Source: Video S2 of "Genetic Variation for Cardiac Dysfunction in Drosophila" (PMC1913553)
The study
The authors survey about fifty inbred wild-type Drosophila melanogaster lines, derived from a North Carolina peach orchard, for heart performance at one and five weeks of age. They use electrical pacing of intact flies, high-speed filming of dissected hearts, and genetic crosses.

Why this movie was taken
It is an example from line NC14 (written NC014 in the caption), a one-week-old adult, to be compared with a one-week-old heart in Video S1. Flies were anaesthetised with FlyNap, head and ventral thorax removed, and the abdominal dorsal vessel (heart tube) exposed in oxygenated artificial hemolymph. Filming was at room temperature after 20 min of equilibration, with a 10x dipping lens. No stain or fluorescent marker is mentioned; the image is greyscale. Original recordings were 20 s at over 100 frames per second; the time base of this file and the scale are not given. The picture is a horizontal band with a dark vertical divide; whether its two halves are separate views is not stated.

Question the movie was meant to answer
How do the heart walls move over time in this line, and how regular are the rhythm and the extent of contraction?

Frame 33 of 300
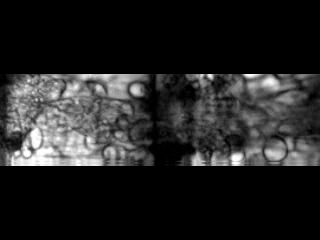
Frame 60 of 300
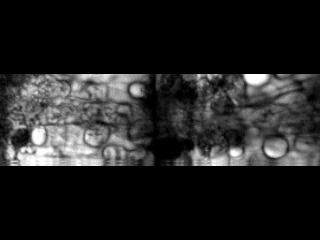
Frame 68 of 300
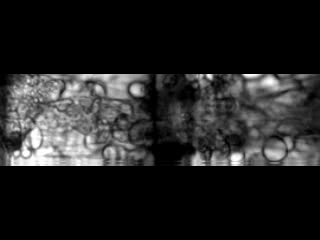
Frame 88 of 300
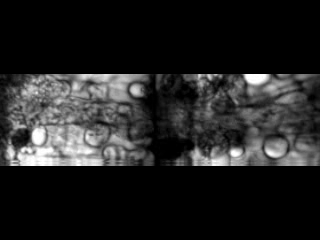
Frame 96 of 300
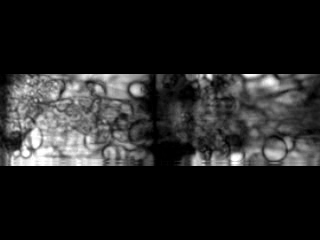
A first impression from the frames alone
The slow pacemaker's delay grows with the number of preceding rapid-type beats, including after a single one. Seen in the beat times: the ordinary slow interval is about 26-28 frames. The first slow beat follows the single rapid-type beat (230) by about 30 frames, the three-beat run (ends 25) by about 34-35, and the seven-beat run (ends 162) by about 45-46. The excess is roughly 2-3, 7 and 18 frames, or about 2-3 frames per rapid-type beat. The summary compared only the two runs; the single beat at 230 adds a third graded point. Inference: this fits cumulative overdrive suppression, for example by sodium-pump activation or slow potassium-current build-up, and it could serve as a measurable memory of recent activity. Each point is one event with about a one-frame error.

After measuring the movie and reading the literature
Fast beats delay the fly heart's slow beat
In one film of one arrhythmic fruit-fly heart, the next slow beat came later than usual after each of three fast episodes (one, three and seven fast beats), and latest after the longest, but each episode length was seen only once and the delay after the single beat is within normal scatter.

The limits come first. This is one film of one heart with three fast episodes, one per run length. The tests that would settle the cause (repeated runs, paced trains, pump or channel block, electrical recording) could not be made from it.

What is seen: two kinds of beat. In 7 of 7 slow beats the left end reaches peak contraction before the right; in 11 of 11 fast-type beats the order is reversed, and the lone early beat at frame 227 belongs to the fast class. The differences are below one frame but do not overlap. Undisturbed slow beats are 28.4, 26.6 and 28.2 frames apart. The wait for the next slow beat is 29.9 frames after one fast beat, 34.0 after three and 44.1 after seven. All three waits exceed all three undisturbed intervals, in rank order, at both ends of the tube. The numbers behind the first reader's observation are therefore confirmed.

What is weaker: the claim that the delay begins with a single beat. That excess is 1.9 standard deviations of a three-value baseline, and two of those values directly follow recovery beats. The neat 2.1-2.3 frames per beat widens to 1.5-4.2 for the single beat under other baseline and strip choices. Run duration predicts the waits nearly as well as run length.

Overdrive suppression with reset is the best reading and is inferred, not shown. A compensatory pause fits two of three episodes (1.90 and 2.03 slow periods) and fails only on the seven-beat run (3.34). A mixture of compensatory pause after short episodes and suppression after the long one is not excluded. No hidden contraction was found in the long pause; a slow swell at frame 195 is no larger than rest drift. Nothing here points to a pump or a potassium current.

The paper's NC14 trace speaks partly against the claim. Gaps range from about 0.56 to 3.6 s by eye, long ones occur without a preceding run, and of two short-coupled beats one is followed by a gap that is not lengthened. Video S1 is regular and cannot test the effect.

The paper reports irregular periods and asystoles but not this relation. Overdrive suppression is established in mammals (PMC4332283; PMC6981137). In flies, recovery that scales with an imposed arrest is the nearest opened result (PMC7324573). What remains new is a possible spontaneous example in one fly.

The decisive test is to pace many NC14 and control hearts with 1-10 beats, varying count and duration separately, and measure the first return interval.

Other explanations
1. Spontaneous irregularity of the slow focus, run length coincidental: about 0.2. For: erratic gaps of 0.56-3.6 s in the NC14 trace without runs. Against: the 3 undisturbed intervals here span only 1.8 frames.
2. Compensatory pause or un-reset slow clock: about 0.12. For: spans across the 3-beat run and the single are 2.03 and 1.90 slow periods, so 2 of 3 episodes fit. Against: the 7-beat span is 3.34 periods (1 of 3 fails); the tube can fire every 6 frames, yet a beat due 5-7 frames after the last rapid beat is missing. A mixture (compensatory pause after short episodes, suppression only after the long run) fits all three and is not excluded.
3. Silent firing or exit block: about 0.1. For: intranodal conduction failure and exit block after fast pacing in human sinoatrial node (PMC6981137). Against: no local twitch in view, including at 195 where an un-reset clock's third tick would fall; the focus may lie outside the view.
4. Conduction time: whole-field lags are under 1 frame, so it cannot make 6 or 16 frames but could contribute to the single-beat excess.
5. Dropped, repeated or held frames: about 0.03. No exact duplicates; hidden loss cannot be fully excluded without the original.
6. Poor repolarisation (KCNQ/sei-like bursts, PMC5459509) could explain the runs, not the graded wait; compatible with the main reading.

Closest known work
Nearest opened paper for the phenomenon: PMC4332283 (passages), guinea-pig ventricle, faster pacing lengthens the first recovery cycle (overdrive suppression). Same: delayed automatic beat after fast driving. Differs: imposed 15 s trains, rate varied, mammal. What is left as new: spontaneous fast episodes in a fly heart, with the wait ranked by run length (3 episodes).
- PMC7324573 (passages): nearest in fly. Heart-rate overshoot and recovery time grow with length of a light-induced arrest. Same: graded memory in fly heart rate. Differs: arrest, not fast beats; after tachypacing the rate is said to revert to resting, and no first-interval delay is mentioned in the passages read, which gives no support to the present reading.
- PMC6981137 (passages): human sinoatrial node, overdrive suppression and exit block. Same: pause after fast drive. Differs: mammal, paced.
- PMC5459509 (passages): KCNQ and sei mutant fly hearts burst, action potentials 1:1 with wall movements. Same: bursts in the semi-intact fly heart. Differs: no wait-versus-burst-length relation in the passages read.
- PMC4758921 (passages): larval optogenetic stimulation; no such relation found.
- PMC6725498 (retrograde contractions in adult Drosophila): could not be opened.
Ten noisy title/abstract searches found no insect report; closed insect literature was not reached.

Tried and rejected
- Threshold crossing missed beats inside fused runs; replaced by trough-to-peak onset.
- Onset order as classifier: unclear in 8 of 10 run beats; peak order used.
- Un-reset clock as sole cause: fails on 1 of 3 episodes (3.34 periods).
- Span since the last slow beat as predictor: residual SD 2.45, against 0.77 for count and 1.21 for duration.
- Hidden contraction during the pause, including the swell at 195: none above rest drift.
- Withdrawn from my first draft: that intervals 'return' to baseline after recovery beats. The intervals in question are part of the baseline itself.
- Conversion to seconds and anterior/posterior orientation: not determinable.

